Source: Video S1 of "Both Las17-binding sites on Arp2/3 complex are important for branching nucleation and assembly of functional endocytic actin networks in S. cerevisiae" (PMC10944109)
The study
Arp2/3 complex nucleates branched actin filaments at endocytic sites. Las17, the budding yeast WASP, can bind it at two sites, one on Arp3 and one on Arp2-ARPC1. The authors alter each site and test the complexes in purified assays and in living cells.

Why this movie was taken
It compares live S. cerevisiae with wild-type or altered Arp3. Four panels, left to right: WT; Arp3 R403D/K404D; Arp3 K363D (point mutations designed to disturb the Arp3 site); Arp3-CA (the Las17-type CA segment of N-WASP fused to Arp3). Green: mNG-Las17. Magenta: Abp1-TagRFP-T, an actin filament-binding protein marking endocytic actin. Overlap looks white. Widefield fluorescence; the methods describe imaging in the equatorial plane. Scale bar 2 µm. The printed clock runs from 00:00:00 to 00:00:30, probably seconds; the methods state 1 min 15 s recordings, so the true time scale is uncertain.

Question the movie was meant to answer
How do Las17 and Abp1 signals look and behave over time in cells with each form of Arp3?

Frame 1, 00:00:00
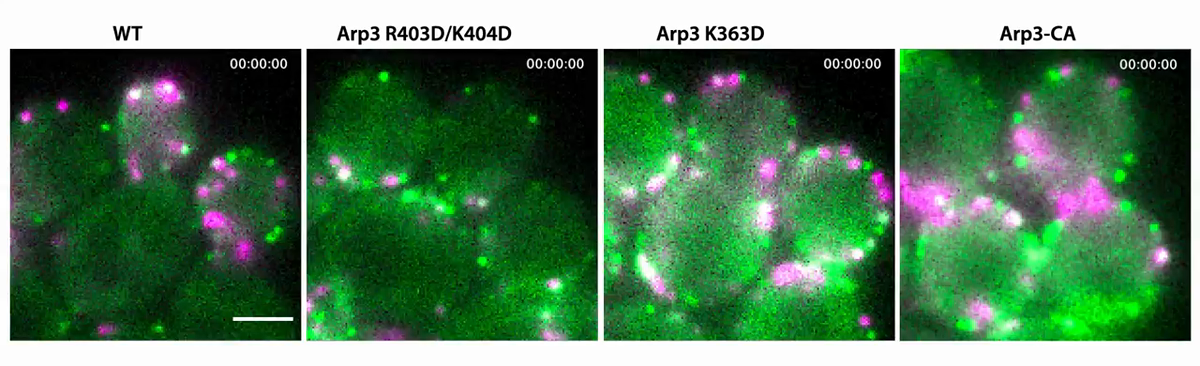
Each cortical spot here is an endocytic site, where yeast must pull membrane inward against high turgor pressure. From other work, Las17 gathers first on the coated plasma membrane and then engages Arp2/3 complex through its CA segment. The branched actin that follows, reported by Abp1, pushes the coat inward while Las17 stays largely at the surface, and the network is then taken apart. A site should therefore pass from Las17 alone, through overlap, to mostly Abp1. The experiment asks what contact at the Arp3 site contributes: two mutants should weaken it, while the fused CA segment may occupy it permanently, probably competing with Las17 there.

Wild-type cells show all three compositions at once, as expected if sites start independently, and their patches crowd into the small, apparently growing buds. Both point mutants still assemble Abp1 at Las17-marked sites, so neither change abolishes actin assembly. K363D cells carry many patches around the cortex, but differences in cell-cycle stage could explain that. Arp3-CA cells look most altered: Abp1 forms broad masses beside discrete Las17 spots, some of which lack Abp1. This could mean excess or persistent actin partly uncoupled from Las17, though crowded or out-of-focus patches could merge similarly. One frame cannot give lifetimes or inward movement.

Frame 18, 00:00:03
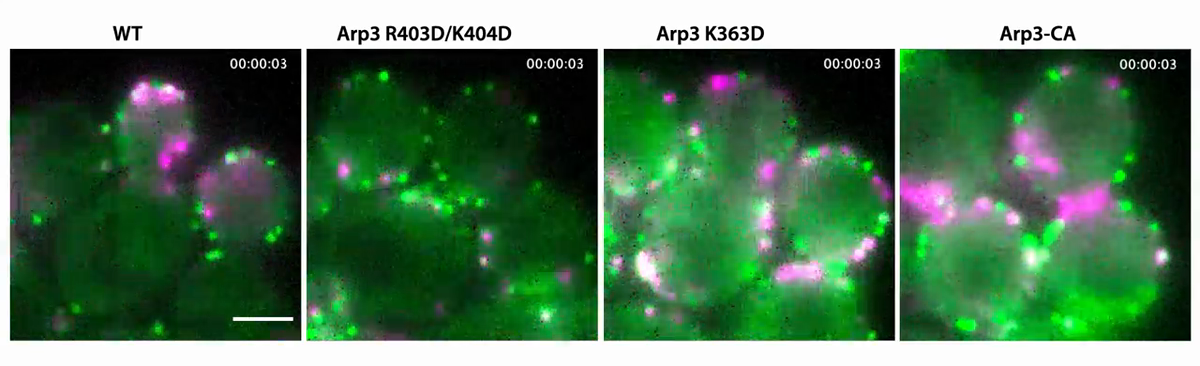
Wild-type sites are now passing through the expected sequence. On the side of the upper bud, a site carrying both proteins loses Las17 and keeps Abp1. In the neighbouring bud, a Las17 patch gains Abp1 while a large Abp1 patch beside it shrinks, and an Abp1-only patch on the mother cortex disappears. Las17 is therefore leaving before the network is dismantled, probably by cofilin-driven severing and debranching. Other Las17 spots persist without Abp1, presumably still waiting for actin to start.

Both point mutants also gain and lose Abp1 at individual sites, so turnover continues, though many Las17 spots in R403D/K404D and crowded patches in K363D stay put.

Arp3-CA keeps its Las17 almost fixed while some of its actin turns over. The Abp1 mass in the upper cell draws together, a large patch at the bottom of the lower-left cell disappears, and a Las17 patch between the lower cells gains Abp1. The masses at the junctions of upper and lower cells and an overlapping site on the outer cortex remain. This favours prolonged actin at some sites rather than a general arrest, though patches replacing one another within a mass would look similar.

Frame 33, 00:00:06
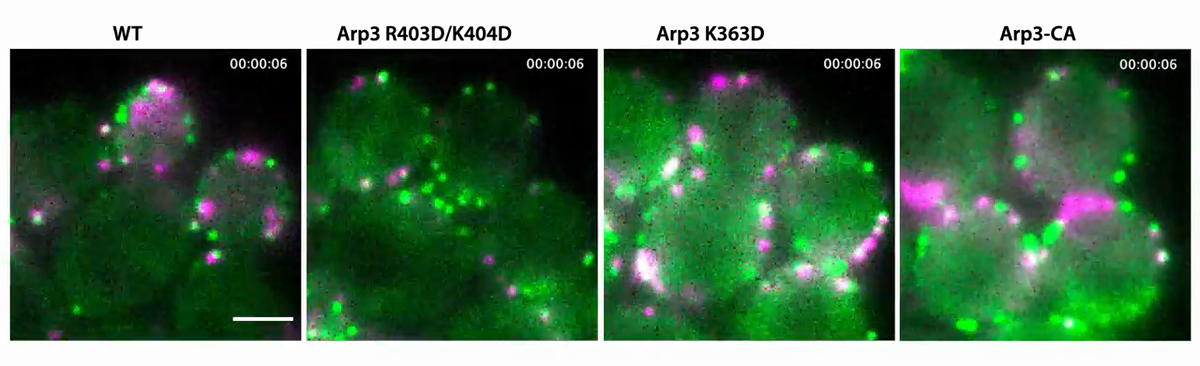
Wild-type sites are still starting actin while others are cleared. Below the neighbouring bud, an elongated Las17 patch that probably holds two adjacent sites gains Abp1 at one end while the other end keeps Las17, so the offset between the proteins need not mean that actin moved inward. Two Las17 sites beside the upper bud also acquire Abp1, and one becomes mostly Abp1. Meanwhile the Abp1 patch near that bud's base shrinks almost away, so assembly and dismantling run side by side.

In R403D/K404D, a few sites gain or lose Abp1, but the central Las17 cluster persists largely without it, perhaps because productive Arp2/3 activation is delayed. In K363D, an Abp1 mass between cells resolves into smaller patches, while the bright patch on the large cell persists.

In Arp3-CA, the Abp1 mass in the upper cell fades to haze, and the site in the cleft between the lower cells passes from overlap to mostly Abp1, so masses and single sites can both turn over. The two masses at the junctions of upper and lower cells and many Las17 spots persist, still suggesting slow turnover elsewhere.

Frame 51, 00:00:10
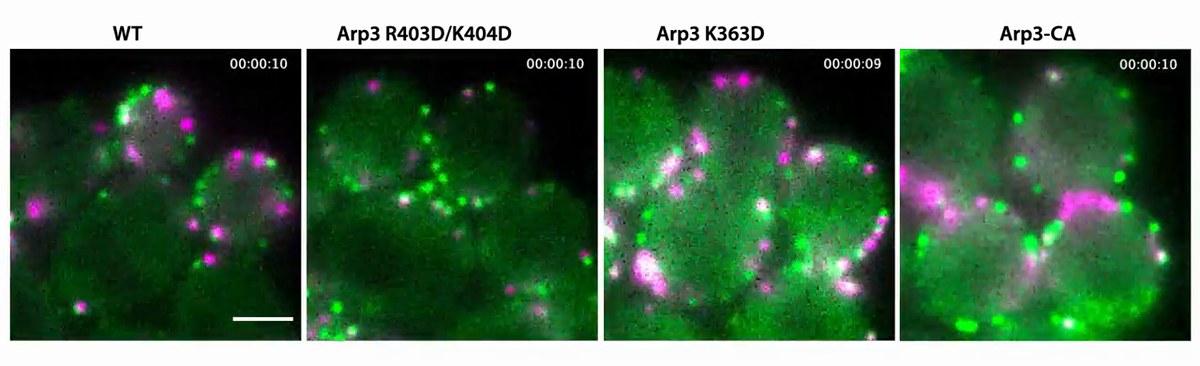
Wild-type cells are running through whole endocytic cycles while new sites begin. Below the neighbouring bud, the overlapping site loses Las17 and keeps Abp1. The Las17-only spot just above it gains Abp1, and the large Abp1 patch nearby moves a little inward and disappears. Along that bud's flank, fresh Las17 spots appear without Abp1, so recruitment is replacing the sites being used up. A Las17 patch on the upper bud gains Abp1 more gradually.

In R403D/K404D, a site on the upper-left cell loses Las17 and keeps Abp1, so some sites finish normally. Most of the central Las17 cluster stays Abp1-free, although spots at its lower edge overlap Abp1, which favours delayed activation over failure.

In K363D, two Abp1 patches at one cell's tip persist with little Las17, perhaps through slower disassembly or repeated replacement.

Arp3-CA's broad masses and most Las17 spots again hold position, the mass on the lower cell mainly changing shape, so some filament turnover may continue within it.

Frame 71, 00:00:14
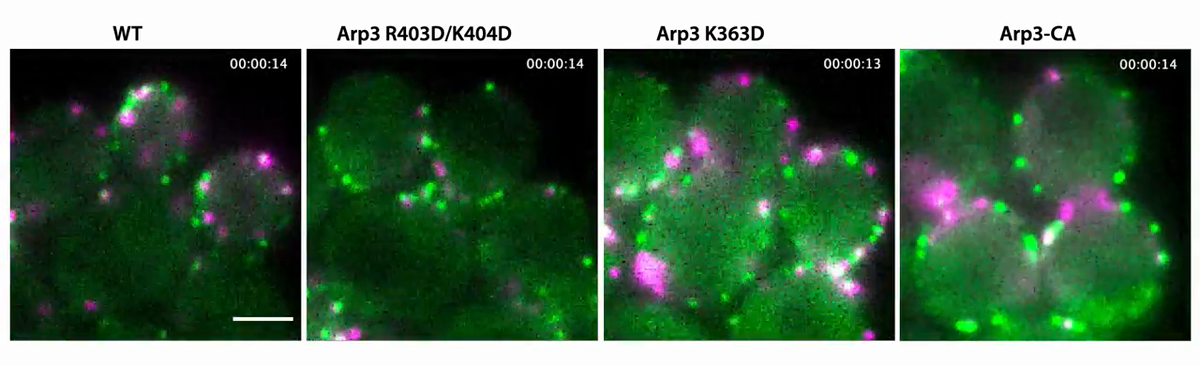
Wild-type sites are completing the whole sequence within this one interval. On the side of the upper bud facing the neighbouring bud, an Abp1 patch fades and the Las17-only spot beside it gains Abp1, loses Las17, then nearly vanishes. On the neighbouring bud's flank, a Las17 spot likewise gains Abp1, becomes mostly Abp1 and shifts inward, while the next spot along starts assembling actin. Sites seem to fire one after another, each with a brief Abp1 phase.

In R403D/K404D, several spots in the long-waiting central cluster now acquire Abp1, strengthening the case for delayed activation, and new Las17 spots line the cell edges.

In K363D, one of the two tip patches finally disappears, and the large lower mass loses Las17 but keeps Abp1, so dismantling may lag.

In Arp3-CA, one site runs the handover backwards: on the lower-right cell's outer cortex, a site that has overlapped since the start loses most of its Abp1 but keeps its Las17, as if actin ended without releasing the nucleator. The Abp1 arc on the same cell, dense since the start, now breaks up along its outer part. Other cortical Las17 spots mostly hold still, although one between the lower cells gains Abp1.

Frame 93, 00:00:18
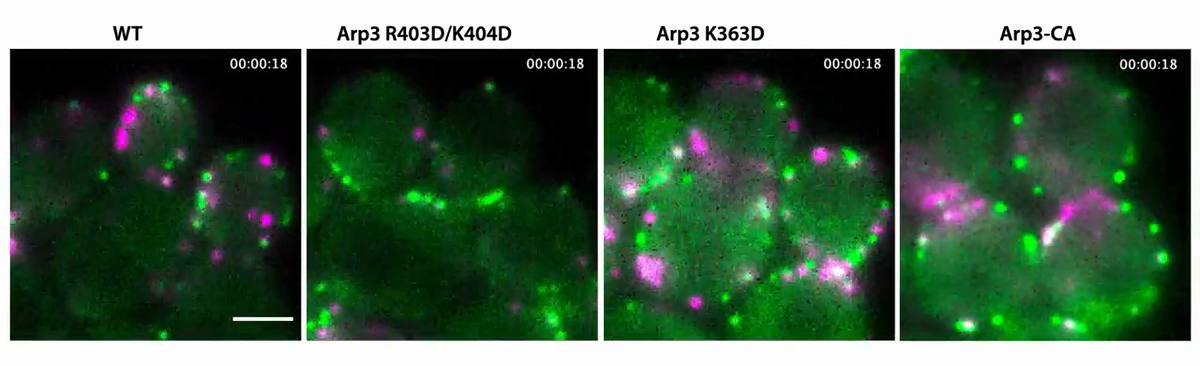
Wild-type buds are now handing over from nucleator to network in a coordinated run. Along the upper bud's outer flank, the Las17-rich arc loses Las17 site by site, leaving two strong Abp1 patches at the cortex. On the neighbouring bud, the Abp1 patch that had separated from the flank moves further away and fades, probably as actin is stripped from a freed vesicle. Las17 spots behind it pick up Abp1 in turn.

In R403D/K404D, the column of sites between the upper cells loses Las17 and keeps weak Abp1. The lower row remains bright in Las17, but its Abp1 largely disappears. My earlier case for delayed activation there was therefore too strong: that actin may be short-lived or belong to neighbouring sites.

In K363D, the large lower Abp1 mass persists without Las17, while the bright overlapping site between cells fades, so turnover is uneven.

In Arp3-CA, the broad masses loosen into streaks, suggesting network rearrangement. Two long-lived Las17 spots on the lower-left cell gain Abp1, so waiting Las17 there can still lead to actin assembly.

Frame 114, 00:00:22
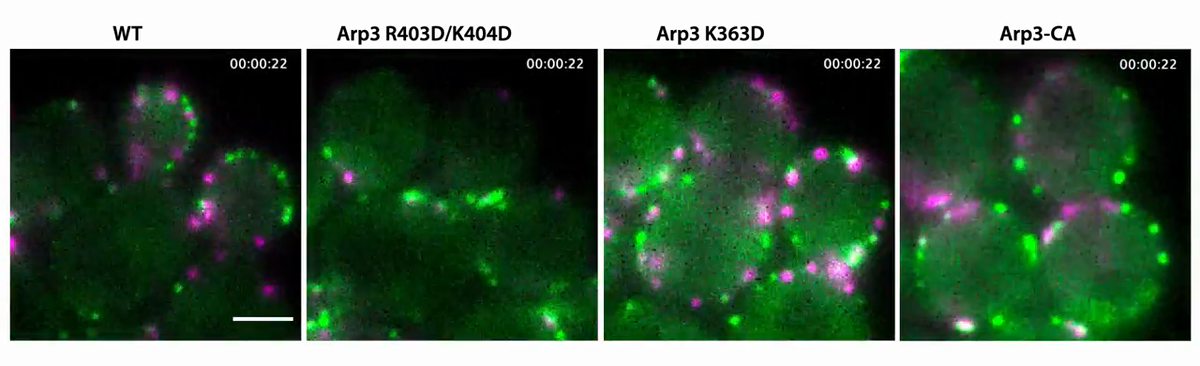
Wild-type buds are clearing finished actin while loading nucleator for the next round. On the upper bud's outer flank, the two strong Abp1 patches shrink; the lower one drifts toward the bud neck before dispersing to haze, as expected for actin being stripped from a released vesicle. On the opposite flank, a row of Las17 spots builds up, mostly still without Abp1. Along the neighbouring bud's flank, three Las17 sites pass into overlap; the upper and lower become mostly Abp1. At the middle one, Abp1 lying beside the Las17 fades before new Abp1 builds on it, so two actin episodes follow each other there.

In R403D/K404D, one Las17 spot on the upper-left cell gains Abp1 and then loses Las17, a quick, normal-looking handover, yet the lower row still waits.

In K363D, the large lower Abp1 mass finally breaks into small patches, so its dismantling was slow rather than blocked. New Abp1 patches appear along the upper cell's edge.

In Arp3-CA, the mass on the lower-right cell loses actin while the left one mainly condenses. The elongated site between the lower cells starts losing Las17 at its lower, Abp1-bearing end, but most cortical Las17 spots remain fixed, so turnover continues slowly.

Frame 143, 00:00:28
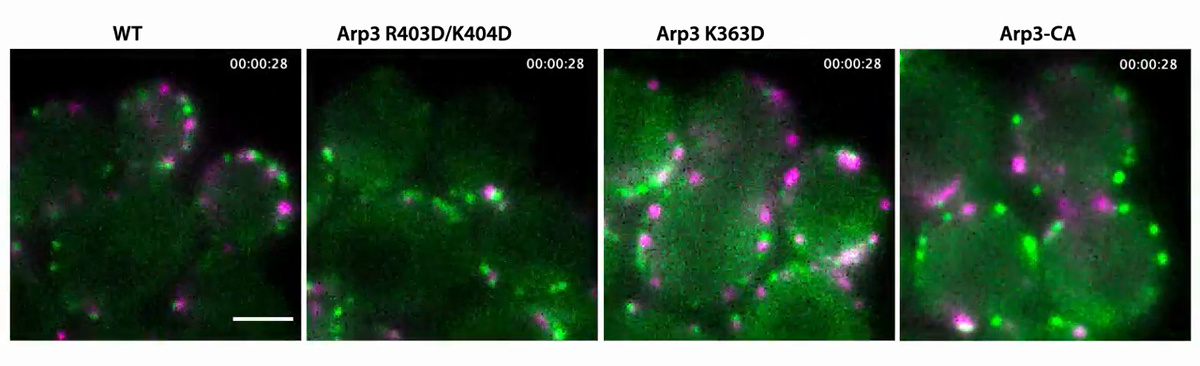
Wild-type buds keep converting stored Las17 into brief actin bursts. On the neighbouring bud's outer flank, a Las17 patch gains Abp1, passes through overlap and ends mostly Abp1. Along its tip, adjacent Las17 spots start actin one after another, while the Abp1 cluster on its inner flank disperses into haze. Near the base of the upper bud, a site on the larger cell passes from overlap to Abp1 alone and fades.

In R403D/K404D, the long-waiting lower row partly fires: its right-hand Las17 cluster gains strong Abp1 and loses much of its Las17, and a site in the cell below also acquires Abp1. This revives delayed activation as an explanation, at least for some sites.

In K363D, sites along the large cell's left flank become mostly Abp1, while the neighbouring cell's tip patch persists.

In Arp3-CA, a waiting Las17 spot on the upper cell gains Abp1 and loses most of its Las17, so handover is possible, yet many others stay fixed. The elongated site between the lower cells empties at its lower end, where both proteins had overlapped for nearly twenty clock units, while its upper end stays rich in Las17. It therefore looks like two adjacent sites, the lower one completing a very slow cycle.

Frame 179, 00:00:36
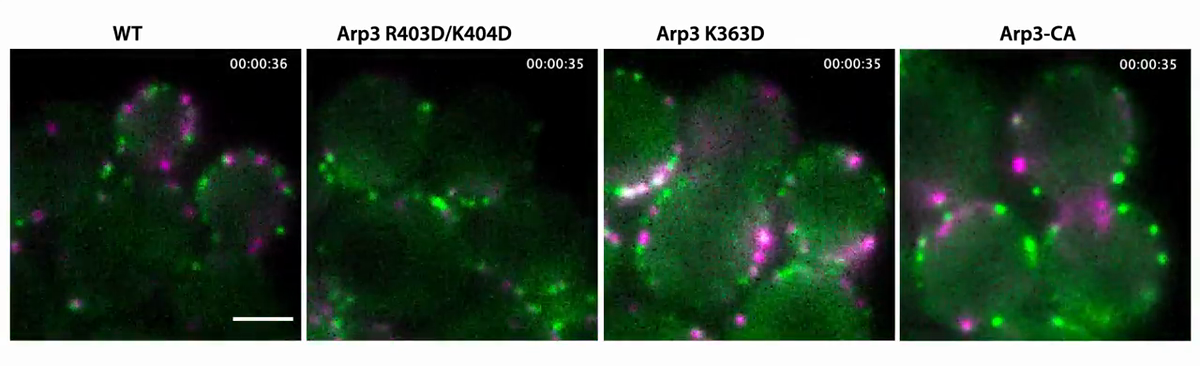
Wild-type buds are finishing one wave of actin assembly while Las17 recharges other stretches of cortex. At the upper bud's base, a large overlapping site loses Las17 and its Abp1 condenses and shrinks. On the neighbouring bud, the strong outer Abp1 patch disappears while the Las17 spot just beneath it stays put, showing that adjacent sites fire independently. Two Las17 spots near that bud's tip gain Abp1, and Las17 collects along its inner flank.

In R403D/K404D, the right-hand site that fired loses its Abp1, so delayed actin there was still dismantled. The brightest Las17 spot beside it keeps waiting.

In K363D, Las17 and Abp1 strengthen together along one cell contact, while Abp1 enlarges on the large cell's opposite flank, probably from several overlapping sites. The neighbouring cell's tip patch shrinks but persists.

In Arp3-CA, a site at the bottom of the lower-left cell loses its Las17 only now, after overlapping Abp1 since about 00:16, so actin can run for some seventeen clock units before the nucleator leaves. A waiting Las17 spot on the upper cell gains Abp1. A bright Abp1 patch just below that spot lasts throughout, a broad mass spreads, and many cortical Las17 spots stay fixed, consistent with poorly coordinated turnover.

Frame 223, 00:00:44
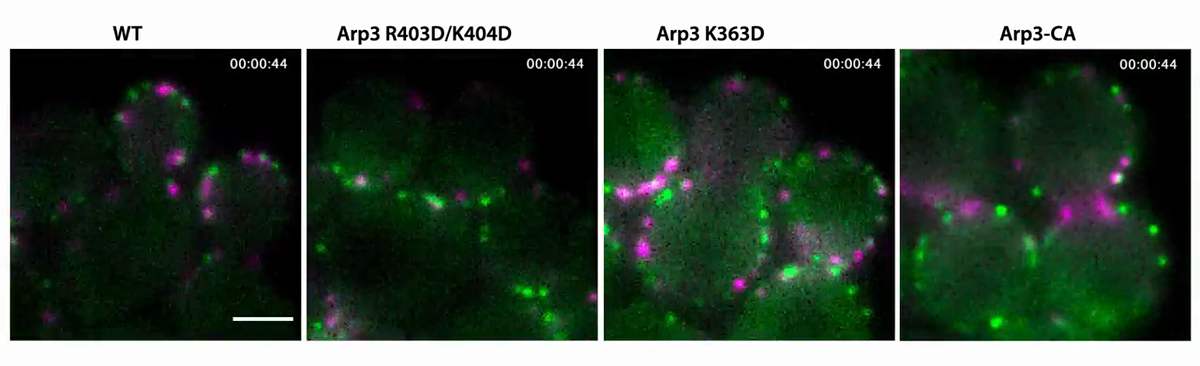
Wild-type buds are spending the Las17 they had just loaded. The Las17 row on the neighbouring bud's inner flank becomes largely Abp1, and Las17 that gathers at the upper bud's tip soon gains strong Abp1.

In R403D/K404D, the brightest waiting Las17 spot finally overlaps Abp1, while a spot between the upper cells hands over fully. Long waits there can therefore still end in actin assembly, supporting delayed activation at some sites.

In K363D, the large cell's flank mass resolves into a chain: Abp1 fades at its upper sites, leaving Las17 spots, while a Las17 spot at its lower end becomes a bright Abp1 patch. The mass was thus several sites firing out of step; the remaining Las17 could be retained or newly recruited. The neighbouring cell's persistent tip patch finally disappears.

In Arp3-CA, two Las17 spots on the upper cell's right edge, one nearly fixed since the start, at last gain strong Abp1, so very long waiting can still end in actin assembly. On the left edge, the upper site completes its cycle. The long-lived Abp1 patch below it dwindles only in the last few clock units, after about twenty, so its dismantling was late rather than blocked. Broad Abp1 masses and several Las17 spots remain.

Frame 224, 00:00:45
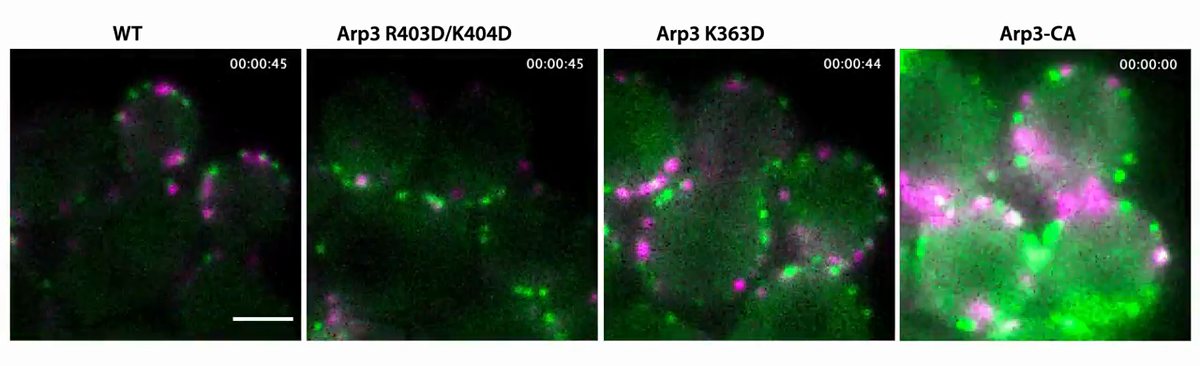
The Arp3-CA cells have not suddenly made more actin or recruited more Las17. Their clock has returned to 00:00:00, so this panel has restarted and the earlier, brighter state is back. The other three strains barely change: wild-type patches keep their Las17 and Abp1 composition, and waiting Las17 spots in R403D/K404D stay in place, as expected over such a short step.

The restart does allow a start-to-end comparison. In Arp3-CA, Abp1 occupies the junctions between upper and lower cells at both times, and many Las17 spots around the lower cells sit in the same places, so much of this nucleator has been retained or replaced exactly in position. Photobleaching took the signal down steadily to about a third of its starting level. Once that loss is allowed for, the Abp1 masses at the junctions have not shrunk overall; the right-hand one dipped around 00:22 and then grew. By contrast, the late loss from the compact patch on the upper cell was too abrupt for bleaching and reflects real dismantling.

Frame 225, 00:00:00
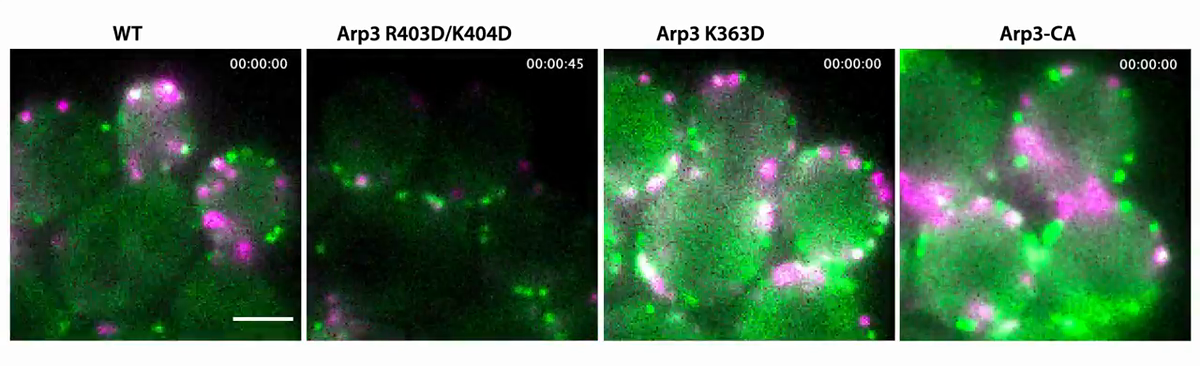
Wild-type and K363D cells have not made a sudden burst of actin. Their clocks have returned to 00:00:00, while R403D/K404D remains at its end and Arp3-CA at its start, so this frame cannot rank the strains by brightness.

The restart does show what each cycle maintains. Wild-type buds keep their cortex stocked with both proteins at start and end, but in different spots and combinations, as expected when short-lived sites are continually replaced.

In K363D, the contact between the large cell and its right-hand neighbour starts with strong Abp1, one site overlapping Las17, but ends as a row of mostly Las17-only spots. The large overlapping mass at the lower contact likewise gives way to a compact Las17 site and smaller Abp1 patches. Those regions therefore turn over and probably reload Las17.

Diffuse signal is higher at the start here too, so bleaching is not peculiar to Arp3-CA and could have exaggerated late Abp1 loss in K363D.

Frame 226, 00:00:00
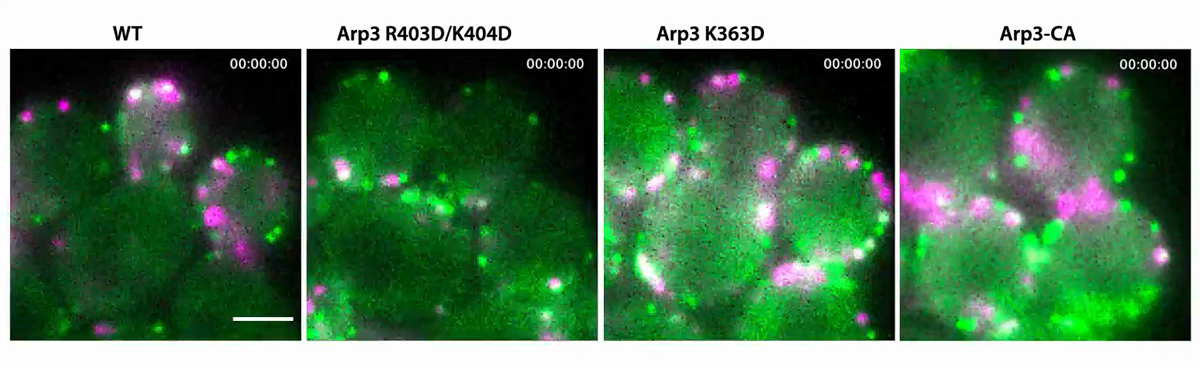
The R403D/K404D cells have not suddenly recruited Las17 or built actin. Their clock has now also returned to 00:00:00, and the other strains hardly change. Their stronger diffuse signal at the start suggests bleaching here as well, so late weak Abp1 need not mean less actin.

The restart shows that R403D/K404D cells keep Las17 along the contact between the upper and lower cells, while its sites change partners. The central cluster begins mostly Abp1-free and ends as separate Las17 spots with one overlapping site. In the lower-right cell, an overlapping site gives way to a row of Las17-only spots, probably through reloading. What I called long waiting could therefore partly be repeated recruitment at one contact.

With all clocks matched, wild-type and point-mutant cells carry mostly discrete patches, whereas Arp3-CA already has broad Abp1 masses. That difference cannot come from bleaching, although crowding, focus and display settings could contribute.

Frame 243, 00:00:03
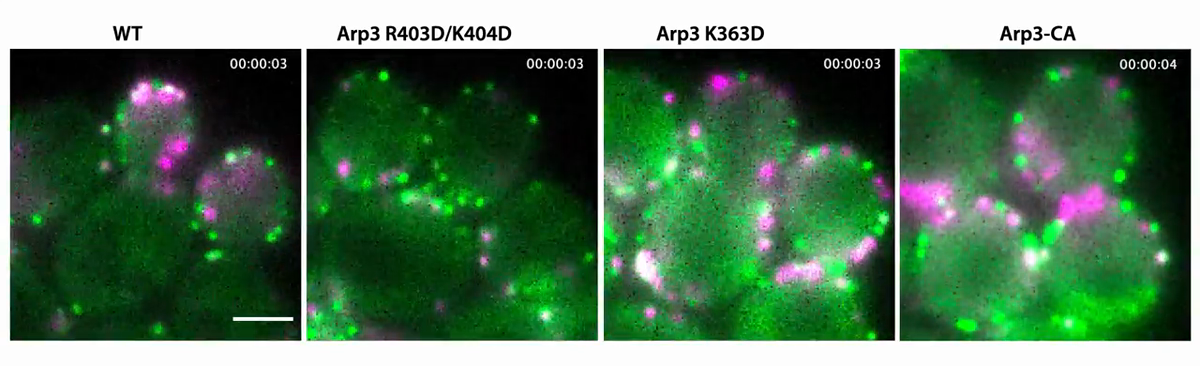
Wild-type sites are repeating events already described, because this is a replay of the opening seconds, so they add detail but no independent support. On the upper bud's flank, Las17 leaves an overlapping site while Abp1 persists, and a faint site just below builds strong Abp1 over most of the interval. On the neighbouring bud, Abp1 beside a Las17 patch stays compact, then abruptly gives way to diffuse signal just inside the bud. Growth therefore looks gradual and clearance fast, as expected if severing and debranching dismantle the network once it detaches.

In R403D/K404D, the site at the left contact keeps Abp1 as Las17 fades, and Las17-only spots appear between the upper cells. In K363D, an Abp1 patch along the vertical contact resolves into a chain of smaller sites.

In Arp3-CA, the upper cell's Abp1 mass shrinks while the masses at the junctions with the lower cells persist, so slow turnover is uneven even within this strain.

